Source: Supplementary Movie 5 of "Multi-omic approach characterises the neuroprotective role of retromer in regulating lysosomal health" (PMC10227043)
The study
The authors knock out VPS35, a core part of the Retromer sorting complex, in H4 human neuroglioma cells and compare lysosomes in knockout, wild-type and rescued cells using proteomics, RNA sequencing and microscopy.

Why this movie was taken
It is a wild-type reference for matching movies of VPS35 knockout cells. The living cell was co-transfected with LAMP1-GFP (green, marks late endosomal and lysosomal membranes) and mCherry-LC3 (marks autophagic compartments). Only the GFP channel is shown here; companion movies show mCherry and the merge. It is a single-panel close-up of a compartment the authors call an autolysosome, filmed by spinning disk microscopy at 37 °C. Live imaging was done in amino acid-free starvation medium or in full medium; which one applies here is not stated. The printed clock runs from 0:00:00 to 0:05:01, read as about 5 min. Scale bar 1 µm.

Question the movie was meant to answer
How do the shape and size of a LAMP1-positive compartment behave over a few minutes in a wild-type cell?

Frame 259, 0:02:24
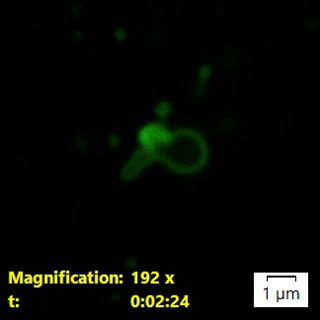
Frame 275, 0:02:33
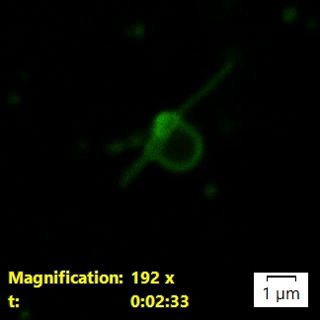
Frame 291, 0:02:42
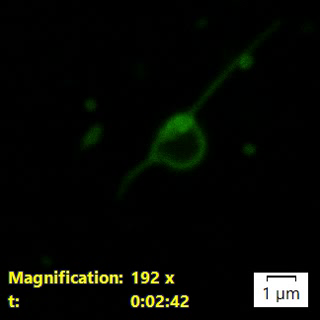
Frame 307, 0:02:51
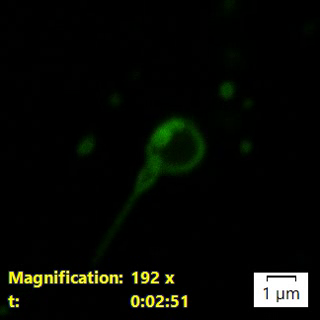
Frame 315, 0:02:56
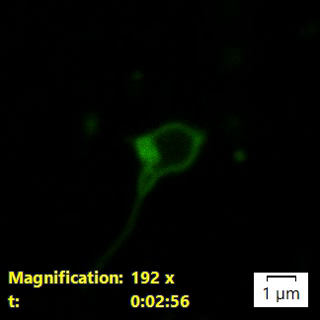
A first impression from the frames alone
Opposing tubules behave as a coupled pair: one roughly doubles in length as its rival collapses. Seen: from 2:33 to 2:42 the newer tubule grows to about 4.4 µm while the older one stays short, thin and curved. By 2:51 the newer tubule is gone and the older one is straight and about 4 µm long, with a hollow spindle at its base. Within seconds the LAMP1-rich body relaxes from a wedge at the lost tubule's base into a crescent. Inference: the two tubules share tension or a limited membrane pool, so one motor team losing grip lets the other extract membrane. This would be a tug-of-war through a continuous membrane, beyond simple bidirectional movement of a cargo. Alternative: chance timing, or tilt bringing the older tubule into focus.

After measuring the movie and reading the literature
One lysosome tubule collapses as its opposite grows
On one lysosome-like compartment, a long membrane tubule collapsed within about 3 seconds and, at the same moment to within about one camera frame, a shorter tubule on the other side began growing faster; this was seen once, a second tubule loss in the same film had no such effect, and whether one caused the other is untested.

The decisive tests, severing one tubule or timing many pairs, cannot be done here, and the one internal repeat went against the idea. What follows is one event on one organelle.

The compartment is a LAMP1 ring about 1.4 µm across, filled with LC3 signal and carrying a bright LAMP1-rich body. By 2:24 it has a short, thick southwest tubule, and a thin northeast tubule grows from the body. The first reader described the event correctly. The northeast tubule reaches about 4.4 µm, then runs back to nothing in under 3 s, while the southwest tubule goes from about 2.2 to 3.8 µm by frame 306 and about 5 µm later. The spindle and the change of the body are real. The merge, mCherry and full-field movies agree, but show the same cell.

The new measurement is timing. Collapse starts at frame 298.0 and fast southwest growth at 297.75, each uncertain by about one frame. Yet the southwest tubule was already creeping outward and straightened at frame 294, about 2 s before its rival let go, so "rival fails, survivor grows" is not the only order.

Signs that fit coupling: the northeast tubule brightens per length as it shortens, LAMP1 signal rises in the southwest tubule and in the vesicle, and LC3 enters the new spindle. Earlier, the southwest stub thinned and lost LC3 as the northeast tubule grew, which suggests shared contents.

Signs against: when a smaller west tubule was lost at frames 338-341, the southwest tubule did not extend, so 1 of 2 losses fits. That loss ended as a vesicle, so it is an imperfect control. The southwest tubule also grew at similar speed with no long rival, and its own loss of over 7 µm was followed by a northeast tubule only seconds later. The ring drifted slightly toward northeast while that tubule was already collapsing, and moved southwest only afterwards. About 10% of the GFP signal is unaccounted for, partly a departing punctum. A coincidence this close has a chance of roughly 6% before allowing for selection. Few knockout frames were viewed.

Focus is unlikely as the main cause. Motors, tracks and tension are inferred. Fig. 7d shows this compartment with both tubules marked a few seconds earlier, discussed only as tubulation and scission. Opposing motor forces on lysosomal tubules and the tug-of-war model are published. What is left is a single, well-timed example that neither proves nor excludes coupling.

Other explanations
1. Chance overlap of two independent tubules (about 0.45). For: by my rough count from a check, SW has about 7 growth onsets per 540 frames, so one within 2 frames of a given time has a chance of about 6% (7x5/540), before allowing for post-hoc choice; 1 of 2 losses shows the effect. Against: the tight onset match and the signal shift.
2. Reversed order, as a version of coupling: SW engages at frame 294 and pulls NE off. For: SW straightens first. Against: NE keeps its length for 4 more frames; the straightening may partly be a return to focus. Not separable here.
3. Scission of NE (about 0.1). For: a bright punctum beside it stays free afterwards, and the source paper reads earlier puncta here as carriers; total GFP falls about 10%. Against: the tip passes back beyond the punctum and a fat stub merges into the body (frames 297-302); the punctum was already at the tubule by frame 281.
4. Focus or tilt as the main cause (about 0.05). For: distal NE and pre-294 SW are dim, and no z data exist. Against: tips move progressively and NE brightens as it shortens.
5. Rotation of the organelle driving both: the body turns mainly after frame 306, after the switch.

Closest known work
Nearest opened: PMC12459091 (JIP4/RILPL1, LRRK2-driven lysosomal tubules). Same: lysosomal tubules extend toward microtubule plus ends and retract through dynein/dynactin, opposing forces giving a metastable structure. Differs: damaged lysosomes; opposing motors act on tubules in general, with no paired tubules changing in anti-phase on one vesicle in the passages read. Left as new: one timed anti-phase event between two tubules of one autolysosome.
PMC9845747 (opened; review). Same: tug-of-war of opposing motors on one endosome. Differs: direction of whole-cargo movement, not tubule lengths.
PMC5576516 (abstract only). Same: elongating tubes build local membrane tension. Differs: ends in scission; one tube.
PMC3211838 (abstract only). Same: membrane mechanics of vesicles joined by a nanotube. Differs: in vitro, no motors.
PMC10662051 (abstract only). Same: motor-driven reversals without regulators. Differs: whole vesicles.
PMC6697732 (abstract only). Same: autolysosome tubulation. Differs: actin-based initiation.
None of 8 title-and-abstract searches returned paired tubules exchanging length; that covers only openly licensed papers.

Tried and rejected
Length correlation over frames 255-330 (r = -0.72) compares two drifting traces, so its P value is meaningless. Rate correlation (-0.65 at lag 0 in frames 285-310) rests on a single event, and so does the circular-shift null. Automatic full-field tracking had dropouts (frames 134-145) and false NE calls from puncta near frames 60 and 106; these were not used. A GFP threshold of 20 cut the dim distal tubule, so 14 was used. Rejected: NE growth shortening SW (SW thinned from 13 to 8 px FWHM and lost LC3, 429 to 64, frames 257-279, but kept its length). Focus change rejected as the main cause, not as a contributor. Ring displacement is near the fit noise (about 0.05-0.1 µm, my estimate).

